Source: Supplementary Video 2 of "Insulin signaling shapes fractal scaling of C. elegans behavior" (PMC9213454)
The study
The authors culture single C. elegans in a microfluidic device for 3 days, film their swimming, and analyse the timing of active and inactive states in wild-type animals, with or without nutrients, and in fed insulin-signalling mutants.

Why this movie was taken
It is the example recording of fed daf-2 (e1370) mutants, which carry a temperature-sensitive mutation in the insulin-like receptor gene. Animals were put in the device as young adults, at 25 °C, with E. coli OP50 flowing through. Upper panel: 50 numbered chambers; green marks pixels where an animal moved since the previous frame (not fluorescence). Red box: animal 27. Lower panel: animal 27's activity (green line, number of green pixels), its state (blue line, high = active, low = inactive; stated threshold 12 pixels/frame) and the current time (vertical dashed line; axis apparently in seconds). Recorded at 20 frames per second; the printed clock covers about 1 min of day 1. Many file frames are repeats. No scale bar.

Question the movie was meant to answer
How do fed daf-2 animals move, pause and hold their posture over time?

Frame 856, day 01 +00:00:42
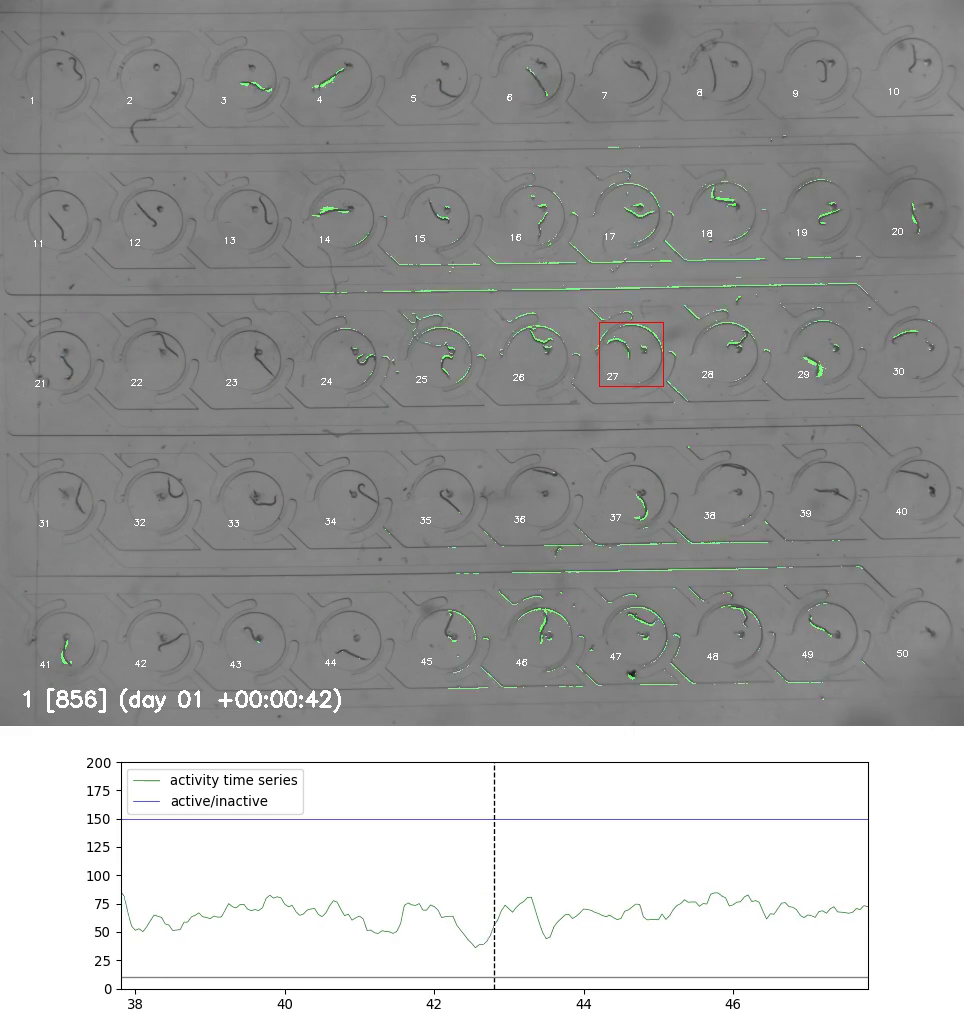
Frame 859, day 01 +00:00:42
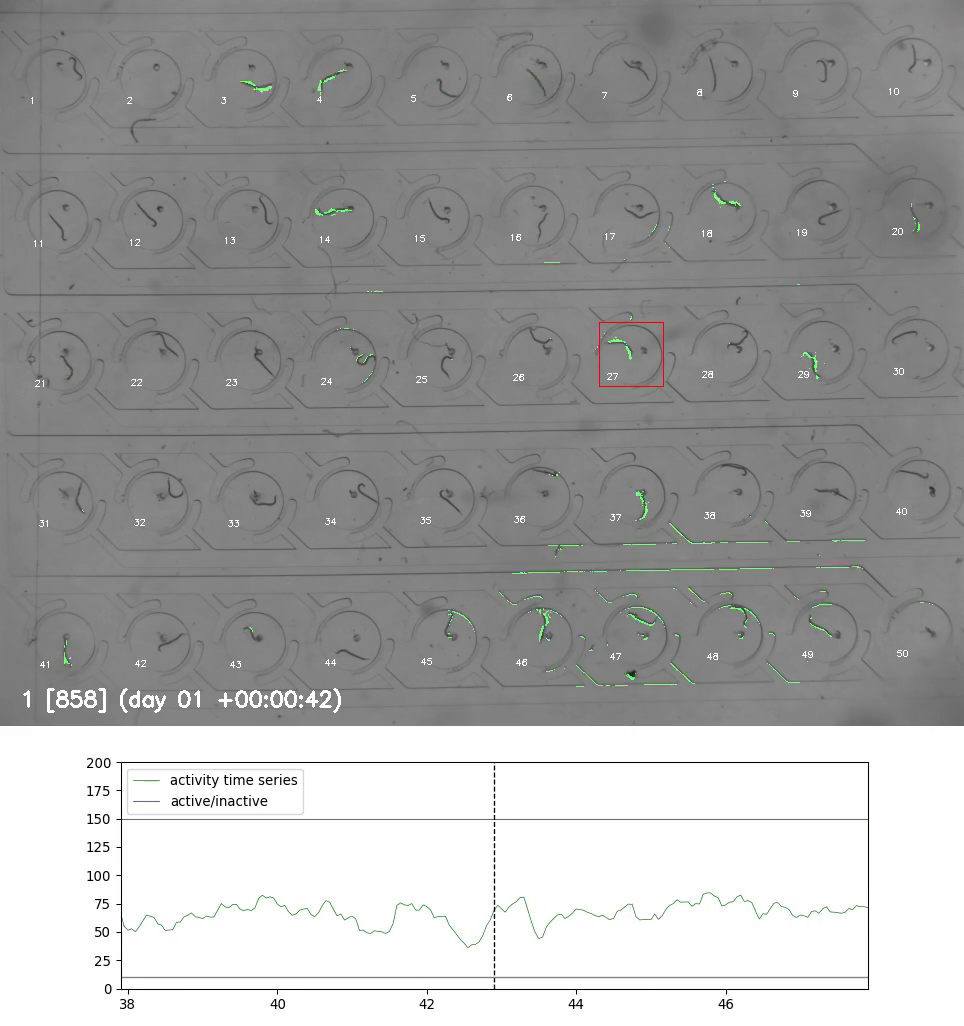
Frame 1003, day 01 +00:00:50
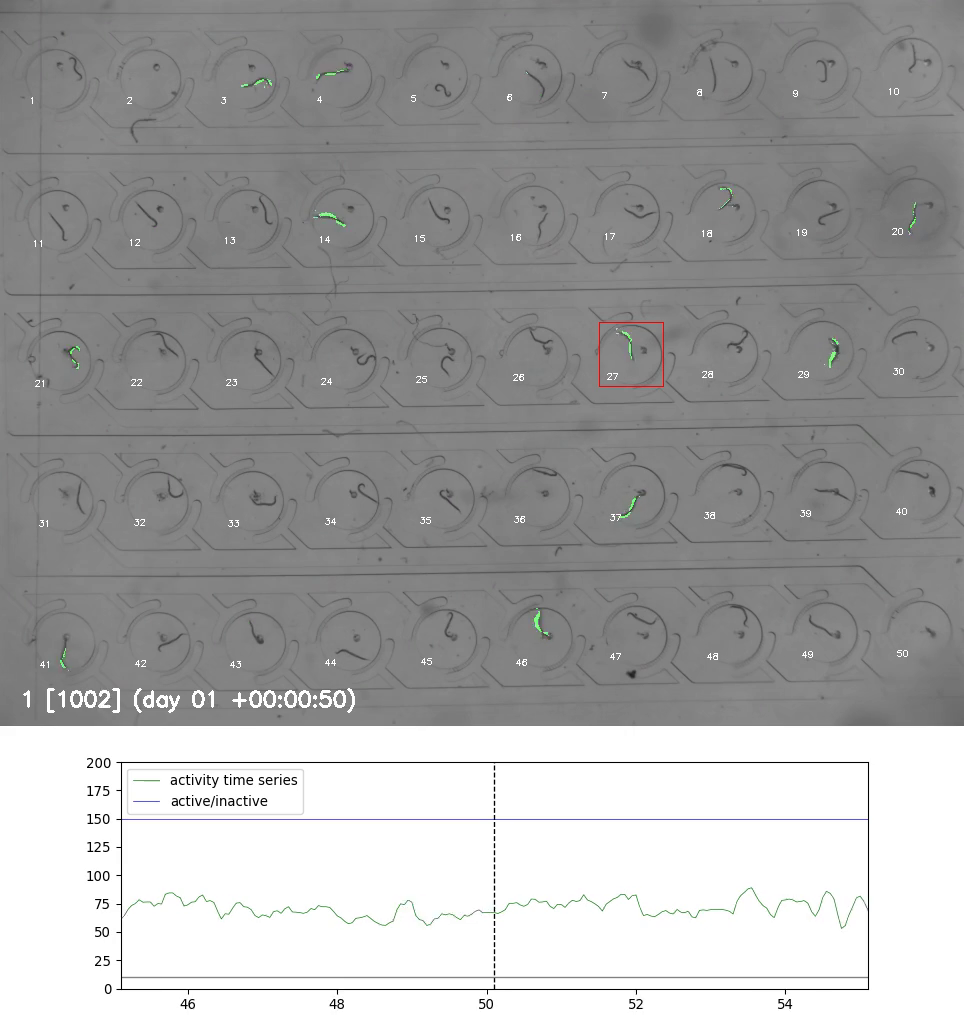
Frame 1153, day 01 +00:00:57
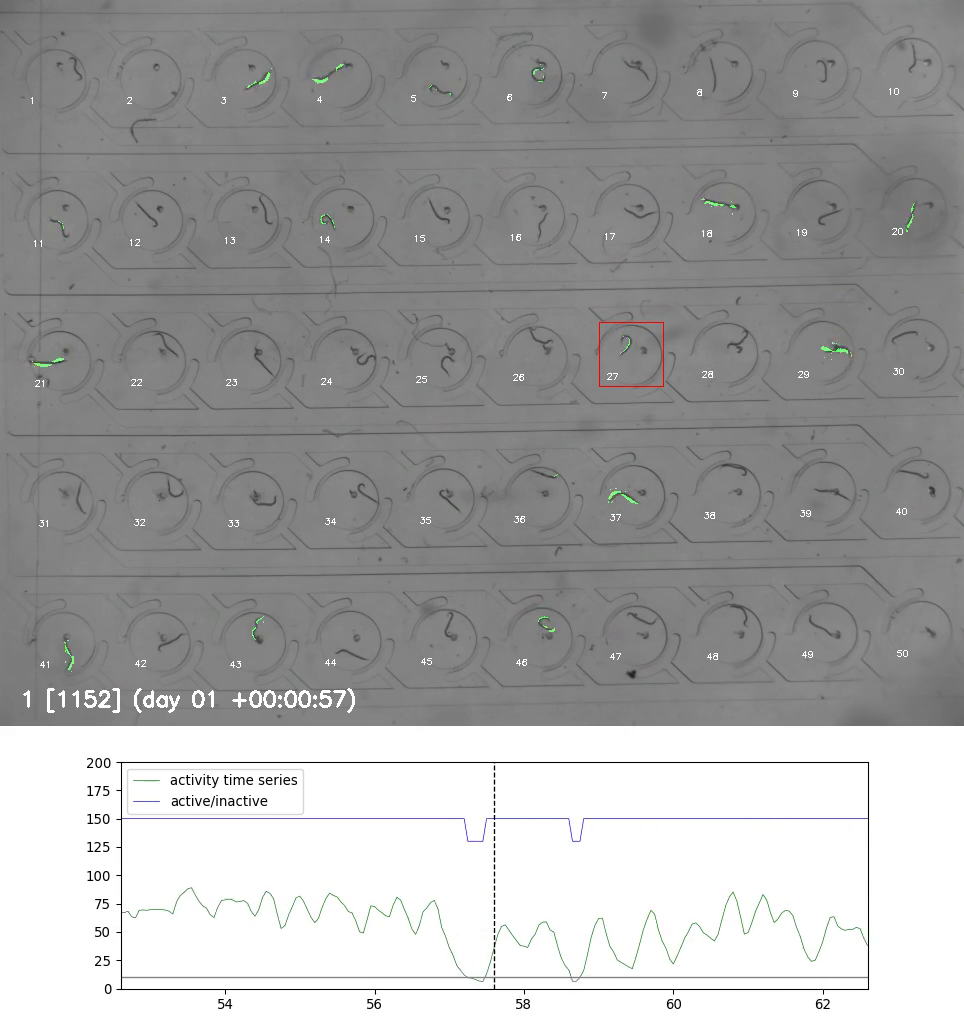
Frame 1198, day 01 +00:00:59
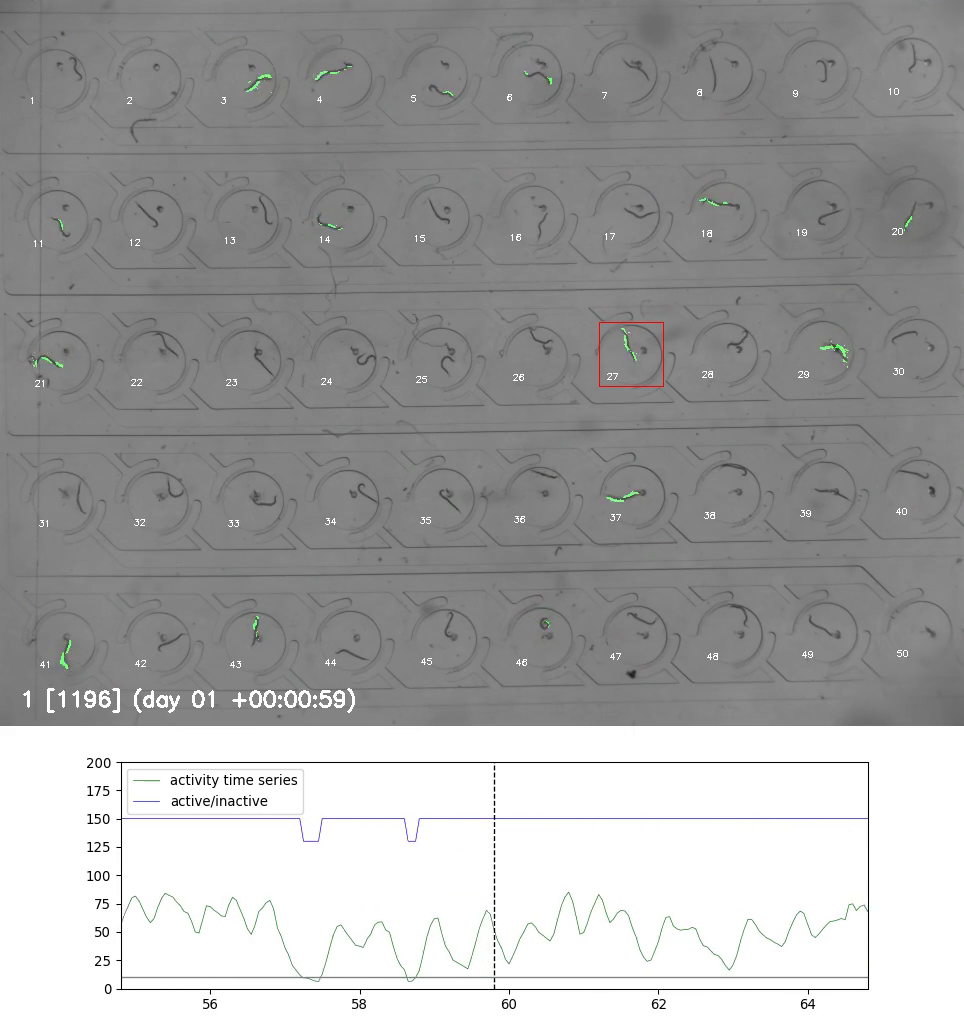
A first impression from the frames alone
Regular, deepening activity surges appear about four seconds before the first lapse. For most of the minute animal 27's trace is uneven, with shallow dips. From about 53 s it changes to regular surges roughly 0.5 s apart with deepening troughs, then collapses below threshold near 57.3 s. A bend travelling along the body keeps some part moving at all times, so pixel change stays fairly even. A body that bends and stops as a whole gives pulsed pixel change. The change may therefore be a shift from travelling to whole-body bends, or stronger one-sided strokes, before swimming drive fails. One surge per usual 0.5 s cycle is odd, because symmetric whole-body bending should give two; either the two half-cycles differ or the true cycle has slowed to about 1 s. This could be an early sign of an approaching pause.

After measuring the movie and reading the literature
Swimming worms often beat slower before pausing
In 46 of 56 filmed worms the swimming beat was slower than usual in the few seconds before a brief pause, with the travelling wave kept, and smoothing of the plotted activity curve probably makes slower strokes show up as regular surges.

What could not be tested comes first: the unsmoothed 20 fps counts are not available, animal 27 gives one usable lapse, and nothing here separates a build-up to a pause from a slow spell in which pauses are commoner.

Animal 27's trace does change before its first lapse, which the authors label posing at 57 s. Eight surges run from 53.5 to 56.75 s, 0.46 s apart, more even than any earlier run of eight. But troughs do not deepen steadily, a similar stretch near 24.5 s led to no lapse, and other measures of regularity do not single the window out.

The body shows a bend travelling along the animal throughout. Its cycle lengthens from 0.52 s to about 0.67 s, and the animal stops in a hook. Whole-body bending is therefore not supported; a one-sided bias appears only near the hold, and the cycle does not reach 1 s.

The odd surge rhythm is probably in part a product of processing. Pixel change should rise twice per cycle, near 3.9 Hz here. The authors apply a moving average, and the trace dips at 4 Hz, suggesting a 0.25 s window. That filter passes 3% at 3.9 Hz but 15-35% at 3.5-2.9 Hz, hiding ordinary strokes and showing slower ones. For this episode that remains inference: the 2.13 Hz surges equal neither the beat nor its double.

Across the three movies, before 129 lapses, beat frequency was below the animal's own control in 46 of 56 animals and 94 of 129 lapses (1.49 v 1.68 Hz, p=3e-7): daf-2 10 of 12, wild type 20 of 24, daf-16 16 of 20. Surges rose in 39 of 56. Lags along the body did not change. Slowing holds for lapses of 0.4 s or more (17 of 21) and is weaker but present 4.5-2.5 s before onset (38 of 53 animals, p=7e-4), whereas the surge rise there fails in daf-2 (6 of 11) and before longer lapses (7 of 14). The slowest tenth of windows precede a lapse in 31% of cases against 14%. It is a tendency, not a rule.

The passages read describe sudden switching, and the figures plot such traces without analysing this. The nearest paper opened, PMC7478975, calls stops sudden. I found no report of pre-pause slowing in swimming, but the search was small and two likely papers were not reached.

Verdict: surges real in one animal; whole-body bending disfavoured; slowing before pauses supported as a group tendency, cause unknown.

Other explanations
1. Switch from travelling to whole-body bends: disfavoured, about 7%. At 53-57 s head-mid lag is 51 deg and mid-tail 119 deg, against mostly 56-78 and 81-144 earlier. Head-mid is a little smaller, but a clear wave remains. No group change in lag over 56 animals; one of six per-movie comparisons is nominally lower (wild type, mid to one end, p=0.049).
2. Stronger one-sided strokes: possible late contribution, about 15%. Mean mid-body bend is -0.09 rad at 53-57 s, and -0.39 only in the window at 56 s, which includes the hold. Animal 27's pre-lapse |mean bend| is 0.26 v a control 95th percentile of 0.22 (n=1); group 0.12 v 0.11, p=0.41.
3. Coincidence in animal 27: cannot be excluded (one lapse).
4. Slow spell rather than warning: open, about 40% for the group effect. Slowing is already present 4.5-2.5 s before onset (38 of 53 animals, 70 of 100 lapses, p=7e-4), which fits a state as well as a build-up.
5. Threshold crossing by deep ripples: part of the effect. Slowing persists for lapses >=0.4 s (17 of 21 animals, p=0.001).
6. Shake or flow artefact: no such burst seen at 53-57 s; those near 12, 15 and 42 s were masked in group tests.

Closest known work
Nearest: PMC7478975 (opened), same group and counting method: beating interrupted by sub-second posing; swimming "ceased and resumed suddenly". Same: the pause. Left as new: slower beat with intact wave in the seconds before it.
PMC2834598 (opened, passages): genetics of quiescence in liquid; passages read have no stroke-level approach to the pause.
PMC2729753 (opened, passages): thrashing counts; the body cycle is twice the interval between thrashes. Supports the two-per-cycle point; no pauses analysed in passages read.
PMC6736843 (not opened; opening of abstract): RIS as a locomotion-stop neuron; mechanism lead only.
Ghosh and Emmons 2008 and McCloskey 2017, cited in PMC7478975, were not reached and may describe the transition.

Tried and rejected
Colour-based digitisation failed; darkness-based tracing replaced it, with blue-line pickup removed. A first pre-lapse test used a filter that leaks the collapse backwards; redone with window-local spectra, by lapse duration, and with controls matched for preceding quiet. Negative results: daf-2 surge rise absent 4.5-2.0 s before onset (p=0.49-0.85) and in the window ending 2.5 s before (6 of 11 animals, p=0.83); daf-16 slowing not significant there (12 of 19, p=0.16); before lapses >=0.4 s surges there are at chance (7 of 14). Wild-type slowing is borderline for windows ending 1.5 s before (15 of 24, p=0.053). Raw chamber counts come from downscaled, compressed 10 frames/s video and correlate only moderately with the printed traces.

